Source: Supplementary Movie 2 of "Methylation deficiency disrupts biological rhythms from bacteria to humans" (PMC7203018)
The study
The authors use the drug DZnep (3-deazaneplanocin A), which inhibits the enzyme AHCY and so the methyl cycle that supplies methyl groups, and test what this does to biological oscillators in many organisms.

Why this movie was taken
It tests the drug on the mouse somite segmentation clock, in which the gene Hes7 normally cycles about every 2 h. Presomitic mesoderm tissue from transgenic pHes7-UbLuc embryos was embedded in agarose with luciferin and DZnep or vehicle (water). Grey signal is luminescence from a highly destabilised luciferase driven by the Hes7 promoter; brighter means more reporter. Four panels side by side, one representative embryo each, labelled left to right 0, 20, 50 and 100 microM, taken to be the DZnep dose. Images were acquired every 5 min (exposure 4 min 25 s, 10x objective); it is not stated that each movie frame is one acquisition. No clock or scale bar is given. In the last frame some panels are black; the reason is not stated.

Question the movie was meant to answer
How does the Hes7 reporter signal behave over time in each panel, and does this differ with DZnep concentration?

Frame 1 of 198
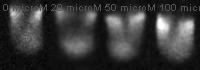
The glowing part of each explant is the unsegmented tail end of a mouse embryo: two strips of presomitic mesoderm flank the midline and join at the rounded tail bud. Formed somites lie just anterior and stay dark, as the paper's brightfield recording shows for what appear to be the same 0 and 100 microM embryos. In each cell, Hes7 protein represses its own promoter, then it and its mRNA are degraded and transcription restarts, giving a cycle of about 2 h. Notch signalling keeps neighbours in step, and cells slow their cycle as they mature, so expression normally sweeps from tail bud to anterior, where a somite boundary is set. The short-lived luciferase reports promoter activity with a modest lag.

DZnep blocks AHCY, so S-adenosylhomocysteine should build up and inhibit methyltransferases, including those that methylate mRNA. The test is whether the loop then slows, weakens or stops.

At the start, the Hes7 promoter has been active in all four tissues, with paired anterior bands beside a dimmer midline. At 20 microM a separate tail-bud domain glows behind a dim zone, probably a new wave following an older one; 50 microM is similar but less separated. At 0 and 100 microM posterior signal is more diffuse, and the anterior bands are strongest at 100. These differences probably reflect embryos caught at different clock phases, plus embryo-to-embryo brightness; one frame cannot reveal a drug effect or show oscillation.

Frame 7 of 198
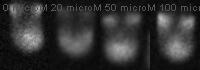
All four tissues are turning over a clock cycle: tail-bud cells are in, or have just entered, a new round of Hes7 promoter activity while the anterior cells end theirs. At 0, 50 and 100 microM the tail bud brightens steadily as the paired anterior bands dim, leaving a quiet zone between them. Falling Hes7 protein has probably released the promoter posteriorly, while anterior cells have shut it off and their reporter decays.

The 20 microM tissue is ahead. Its anterior bands nearly vanish and its tail-bud domain spreads forward along both flanks into a U, supporting the earlier guess of a new wave behind an older one. Such a wave is probably successive cells switching on rather than cells migrating.

The 100 microM bands remain brightest, but they started that way. So the clock still advances at every dose; if frames are 5 min apart, only about 30 min have passed, perhaps too little for S-adenosylhomocysteine to build up and act.

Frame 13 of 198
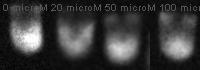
The tail-bud cells are carrying the new Hes7 pulse toward its peak, and the wave is now entering the flanking presomitic mesoderm. At 0 microM the posterior signal climbs frame by frame until part of it saturates the display, and its front advances along both flanks, further on one side, perhaps because the explant is tilted. The climb means luciferase is made faster than it decays; Hes7 repression probably arrives late because transcription, splicing and translation take time.

At 20 microM, still furthest ahead, the U has become a V as expression extends forward along each strip while midline cells stay dim. At 50 microM the front is just beginning to notch, and at 100 microM the domain is still rounded. The old anterior bands fade everywhere, most slowly at 100 microM, where they began brightest.

The vehicle tissue rises most, but phase and reporter level differ between embryos, so one partial cycle cannot show that DZnep weakens the pulse.

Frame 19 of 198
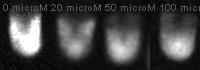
The presomitic mesoderm at 20 microM appears to be starting its next clock cycle: its tail-bud cells brighten into a separate patch while the previous wave persists as paired anterior bands, with dimmer cells between. Posterior cells have probably degraded enough Hes7 to release the promoter again while slower anterior cells are still finishing the older pulse. If frames are 5 min apart, about 90 min separate this patch from the tail-bud domain in the first frame, roughly compatible with a 2 h clock.

At 0 microM the wave runs up both flanks, the lagging side catching up, and leaves midline tissue dim. Its signal now saturates, so its peak cannot be read. The 50 microM domain notches into a U, and the 100 microM domain spreads forward but stays rounded, as their old anterior bands fade into the background.

Posterior signal at 50 and 100 microM has nearly levelled off while vehicle kept rising. That could be early drug weakening, but phase or reporter level explains it equally well.

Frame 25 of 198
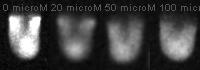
The 20 microM tissue has come round to nearly its starting pattern: its tail-bud patch brightens and sharpens while the anterior bands shrink forward and dim, leaving a dark zone between. The brightening supports the earlier reading that posterior cells had begun a new cycle. At 5 min per frame this return took about 2 h, as expected of an intact clock.

The vehicle tissue now makes the same split: cells of the posterior flanks dim, first on one side, separating paired anterior bands from a round tail-bud domain. That domain remains saturated, so it could be a new pulse or the remainder of the old one.

At 50 and 100 microM, posterior cells pass their peak and dim as expression advances up both strips, deepening the U at 50 and notching the domain at 100. Rising Hes7 is probably shutting its promoter down. Both pulses peaked below vehicle, but the wave still travels; whether these tail buds restart will be the more telling test.

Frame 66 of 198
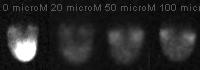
The vehicle clock keeps cycling strongly; the DZnep-treated clocks have each sent out another wave but are now late to restart. At 0 microM, cells filled the tail bud and both flanks with Hes7 reporter, then shut it off in the posterior flanks and anterior bands, recreating frame 25's split about 32 frames (roughly 160 min) later. Its tail-bud domain now expands again. The domain seen at frame 25 shrank a little further before growing, so it was mostly the tail of the older pulse.

The restart test is answered: 50 and 100 microM tail buds fired again about 25 frames (2 h) after their previous peak, and today's paired anterior bands are the result. Their waves reached the flanks more slowly than before, 8 to 12 frames after the tail-bud peak instead of within a few. In the flanks, this wave was as strong as the previous one at 20 and 50 microM, but about a quarter weaker at 100.

The 50 and 100 microM tail buds are now dim, without a clear next patch. At 20 microM the successor is only a faint, broad posterior glow, around 40 frames after the patch of frame 25, hinting at slowing. Being caught between waves makes this tissue dimmest, so the frame says little about dose.

Because vehicle stays bright, shared luciferin loss is unlikely. DZnep probably slows or lowers Hes7 promoter activity, though reduced luciferase synthesis or failing cells could contribute.

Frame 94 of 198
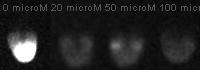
The vehicle clock completes one more cycle on time, whereas all three drugged tissues manage a wave that is both small and late. At 0 microM, Hes7 reporter fills both flanks, still saturating, splits into anterior bands and a tail-bud domain, and re-expands, nearly recreating frame 66; its tail-bud low points are about 26 frames (2.2 h) apart.

At 20 microM, the faint posterior glow became a real wave that ran forward and is now dying without a distinct successor. At 50 microM, the tail bud peaked 40 to 43 frames (about 3.5 h) after its previous peak, against 25 frames for the cycle before, and its wave produced today's anterior bands. At 100 microM, old bands faded and the tail bud brightened only slightly, also about 43 frames after its last peak; that glow is now entering both flanks as a faint U.

These tail-bud pulses reach only about a third to two fifths of the previous height, and in the flanks 100 microM is weakest so far. The loop therefore appears both slower and lower in output. Slower production or turnover of Hes7 would lengthen its delays, but generally failing cells could look the same.

Waves end closer to the tail everywhere, probably as the presomitic mesoderm shortens through segmentation.

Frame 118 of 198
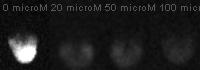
The vehicle clock makes one more strong cycle, while treated tissues manage weaker, less distinct pulses. At 0 microM, Hes7 reporter fills both flanks, then clears from the midline and posterior flanks, and a fresh tail-bud domain expands. This nearly restores frame 94's pattern in 24 to 27 frames, a little over 2 h, so the explant can sustain the clock in culture.

At 20 microM a faint posterior glow becomes a wave ending in short-lived bands, stronger on one side. Its tail-bud peak comes about 28 frames after the last, near vehicle's spacing, so the clock can still turn at normal pace with little output. At 50 microM the old bands fade and only blurred flank signal follows. Its tail bud shows no measurable new peak, so any further turn of the loop is uncertain.

At 100 microM the faint U reaches the anterior flanks about 10 frames after its tail-bud peak, a last weak travelling wave, then sinks to a broad glow with no pattern. Desynchronised but healthy cells should hold an average glow, so the continued fall suggests lower promoter activity, although reduced luciferase synthesis or failing cells would look the same.

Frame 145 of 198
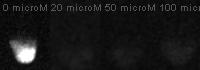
The vehicle clock completes another strong cycle, while Hes7 reporter at 20 and 50 microM fades almost to background without a visible restart. At 0 microM, expression fills the tail bud and both flanks, splits into paired anterior bands and a tail-bud domain, and returns to nearly frame 118's pattern in 27 frames (about 135 min).

At 20 microM the last bands shrink and die. At 50 microM the blurred flank signal first gathers into a weak band, stronger on one side, then fades too. In vehicle, the tail bud refires as its bands fade; here any new pulse is late or below detection.

At 100 microM a diffuse glow without waves declines more slowly and is now the brightest of the treated three, so rhythm and reporter level need not fail together. Simply losing Hes7 should release the promoter, so this darkness probably reflects missing activation, persistent repression, or failing luciferase synthesis or cells.

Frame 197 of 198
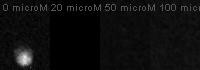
The vehicle clock is still cycling at the end, but in a smaller field of cells and now with less output. Its tail-bud domain expands to fill the remaining presomitic mesoderm, the whole tissue dims, and a new tail-bud pulse starts to brighten in a small core as faint anterior remnants fade. The core's low points are about 26 to 28 frames (just over 2 h) apart, so the period is unchanged. The pulse that peaked near frame 180 saturated only a small area, and the new one starts from a lower level. Timing has therefore outlasted amplitude, probably because progenitors, luciferin or tissue health are running down after about 16 h. The wave has little distance left to travel, fitting continued shortening.

No treated tissue restarts visibly. The 20 and 50 microM reporters are essentially at background by frame 173, while the 100 microM glow lingers faintly, then disappears around frame 190 without a wave. The later featureless black at 20 microM is probably missing data, not further loss.

Overall, DZnep-treated clocks first ran, then slowed, weakened and went dark, without dose order in when they went dark. One embryo per dose cannot separate a stopped Hes7 loop from failing luciferase synthesis or dying cells.

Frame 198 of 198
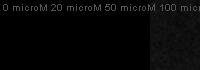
The vehicle clock almost certainly did not stop here; its recording probably ended. A bright tail-bud pulse vanishes within one frame, and even a highly destabilised luciferase, in cells still holding its mRNA, should take many minutes to fade. The background noise disappears with it, which no change in Hes7 promoter activity could cause. The 50 microM field loses its noise in the same way, as 20 microM did earlier, strengthening the view that those blanks are missing data, perhaps from series of unequal length.

Only the 100 microM tissue can still be read: its background noise persists but no reporter stands above it, so its promoter output, luciferase synthesis or cell health has not visibly recovered.

The last usable vehicle state is therefore frame 197, with the tail bud still firing. The 20 and 50 microM tissues had gone dark well before their recordings ended, and the 100 microM tissue about ten frames before this one, so that contrast stands, with its cause still unresolved.

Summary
Cells of the presomitic mesoderm each run a Hes7 loop in which Hes7 protein represses its own promoter and is then degraded, so transcription restarts. Posterior cells lead and anterior cells lag, so expression sweeps from tail bud to anterior without cells needing to migrate. Times assume 5 min per frame.

All four tissues began with an active, travelling clock, at different phases. The vehicle tail bud peaked about every 27 frames (2.2 h, range 24 to 29) until the recording ended after frame 197 (about 16 h). Its waves ended progressively closer to the tail, and its last full pulse was weaker.

The next treated wave kept most of its strength, though 100 microM was already weaker. The one after it, at frames 76 to 100 (6 to 8 h), was late and had a tail-bud pulse only about a third to two fifths as high. At 100 microM this was the last visible wave; 20 microM made one more. By frame 145 (12 h), 20 and 50 microM were almost dark, and the diffuse 100 microM glow faded by about frame 190. Featureless black panels at the end are probably missing data.

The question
The movie answers largely, within one embryo per dose. The Hes7 reporter oscillates to the end in vehicle, shown by frames 19, 66, 94, 118 and 145 and by the kymograph of one vehicle flank. In every DZnep panel it cycles first, then slows, weakens and goes dark (frames 66, 94, 118, 145 and 173).

Slowing is visible. Tail-bud peaks at 50 and 100 microM were about 25 frames apart, then 39 to 43; flank waves at 20 microM came 35 to 38 frames apart, before a last interval near 28 to 30. The paper's brightfield recording, which appears to show the same 0 and 100 microM embryos, agrees: its arrows mark new somites at frames 9, 25 and 52 in vehicle, but 9, 31 and 75 at 100 microM.

Dose dependence is partial. In the flanks, the third wave was strongest at 20 microM and weakest at 100, but tail-bud loss and slowing were not clearly graded, and 100 microM glowed longest among treated tissues. Vehicle saturation and possible toxicity limit the causal reading.

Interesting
First, rhythm and reporter level seem to separate. The 100 microM tissue kept a diffuse glow for about 80 frames after its last weak wave, at about frame 100. Its cells may have lost synchrony or settled at low promoter activity. Confidence is low to moderate; single-cell Hes7 imaging, with a constitutive luciferase and a viability dye, would distinguish these.

Second, output and timing fail differently. Under DZnep a small pulse is also a late one, whereas ageing vehicle loses output but keeps its period. Simple running down, as in vehicle, therefore does not explain the drug's slowing; methyl-cycle inhibition may lengthen a delay in the loop. Confidence is moderate for the pattern, low for the cause. Unsaturated traces from many embryos, drug washout and fresh luciferin would test it.

Third, vehicle waves stop nearer the tail each cycle. In brightfield the tail tip extends while the Hes7 zone roughly halves in length between frames 48 and 170, so drift is not the cause. The determination front probably advances toward the tail faster than progenitors replace the tissue. No somite is marked after the third, although several more waves pass, so late waves may no longer produce clear boundaries. Confidence is high for the retreat, low to moderate for the rest. Mesp2 and Tbx6 markers would test this.

